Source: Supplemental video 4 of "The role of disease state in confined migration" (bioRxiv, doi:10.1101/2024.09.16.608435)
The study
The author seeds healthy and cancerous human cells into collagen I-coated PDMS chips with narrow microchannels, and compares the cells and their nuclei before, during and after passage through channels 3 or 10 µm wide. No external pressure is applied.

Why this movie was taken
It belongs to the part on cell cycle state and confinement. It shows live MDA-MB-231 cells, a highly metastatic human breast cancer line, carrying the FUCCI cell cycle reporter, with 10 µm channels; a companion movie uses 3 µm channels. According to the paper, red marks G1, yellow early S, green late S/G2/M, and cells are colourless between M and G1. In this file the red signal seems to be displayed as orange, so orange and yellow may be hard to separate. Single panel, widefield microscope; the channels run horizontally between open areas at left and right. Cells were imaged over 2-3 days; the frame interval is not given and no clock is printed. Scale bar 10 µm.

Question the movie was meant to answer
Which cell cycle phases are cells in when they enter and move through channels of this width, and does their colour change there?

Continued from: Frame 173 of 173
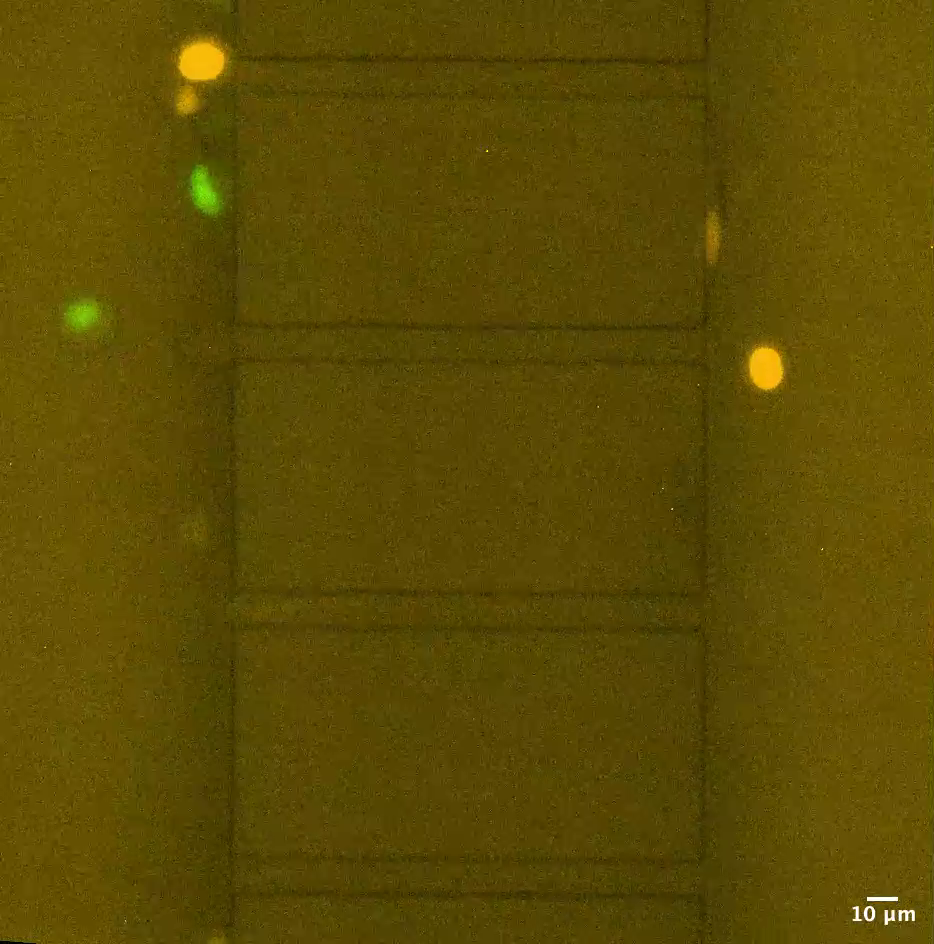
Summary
MDA-MB-231 cells crawl through collagen-coated 10 µm channels without applied pressure, probably by adhesion and actomyosin contraction. The FUCCI reporters follow the cycle through timed destruction of Cdt1 and Geminin fragments. Cells repeatedly follow outer walls to channel mouths, hesitate or reverse there, and often run quickly inside. An S/G2/M cell leaves one channel by frame 7, enters the next by frame 24 and exits by frame 41. A double-positive cell (apparent G1/S or early S) probes the channel already holding a double-positive pair at frame 10 and retreats by frame 14. It then follows the wall to the next channel, the middle one, enters between frames 26 and 41, and emerges between frames 86 and 113. It becomes almost purely Geminin-positive by frame 159. G1 cells enter from about frame 24 and all leave by frame 173. A double-positive cell with two nuclei barely migrates, loses nuclear confinement of reporter from about frame 78, fades and is gone at frame 97, probably by lysis. If frames span 2-3 days evenly, each is roughly 17-25 min.

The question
Partly answered. Cells enter and cross in G1 (frames 24-173), apparent early S (26-113) and S/G2/M (7-41, 113-159), so none of these phases is required at 10 µm. G1 and S/G2/M cells show no switch inside. The double-positive cells do change, gradually. Judged at the unsaturated rims of their nuclei, against G1 cells whose reporter ratio stays constant, the binucleate cell shifts from Cdt1-dominated toward Geminin inside its channel in frames 1-26. The other double-positive cell makes a similar shift before entry, moves further inside, and clearly loses Cdt1 after exit by frames 136-159. Progression is therefore compatible with 10 µm confinement and is not triggered by entry or exit in any obvious way. Rims give only approximate ratios. There are few cells, no unconfined rate comparison, and saturated nuclei that blur G1 from early S. Reporter-negative cells would be invisible. Phase preference and any effect of confinement on timing therefore remain open.

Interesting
1. The cell with paired nuclei keeps both reporters for about 80 frames, roughly a day if evenly timed, then probably dies; in other FUCCI-MDA-MB-231 cells the overlap lasts about 2 h (PMC5997297). This could reflect stalled S phase, perhaps after failed cytokinesis, or faulty Cdt1-reporter degradation. The other double-positive cell also keeps both reporters very long, yet loses Cdt1 in the end, so slow reporter clearance, or a saturated display that hides it, may contribute. Binucleation is likely, arrest uncertain. Membrane and DNA dyes, EdU, γH2AX and a death marker would test it, with unconfined binucleate cells as controls.

2. Nuclei pass one another in one channel: probably in frames 26-41, and more clearly in frames 113-136, when G1 and S/G2/M nuclei lie side by side and swap order. Cells may deform enough to share the lumen, so a neighbour need not block passage. I am confident about the second case. Confocal stacks with membrane and lamin markers, in channels of varied height, would show how.

3. Cells linger at mouths yet move fast inside, and even slim nuclei hesitate (frames 159-173). Repolarisation at corners may limit passage more than nuclear squeezing. Confidence is moderate. Rounded or flared mouths, with actin and myosin reporters, would test this.

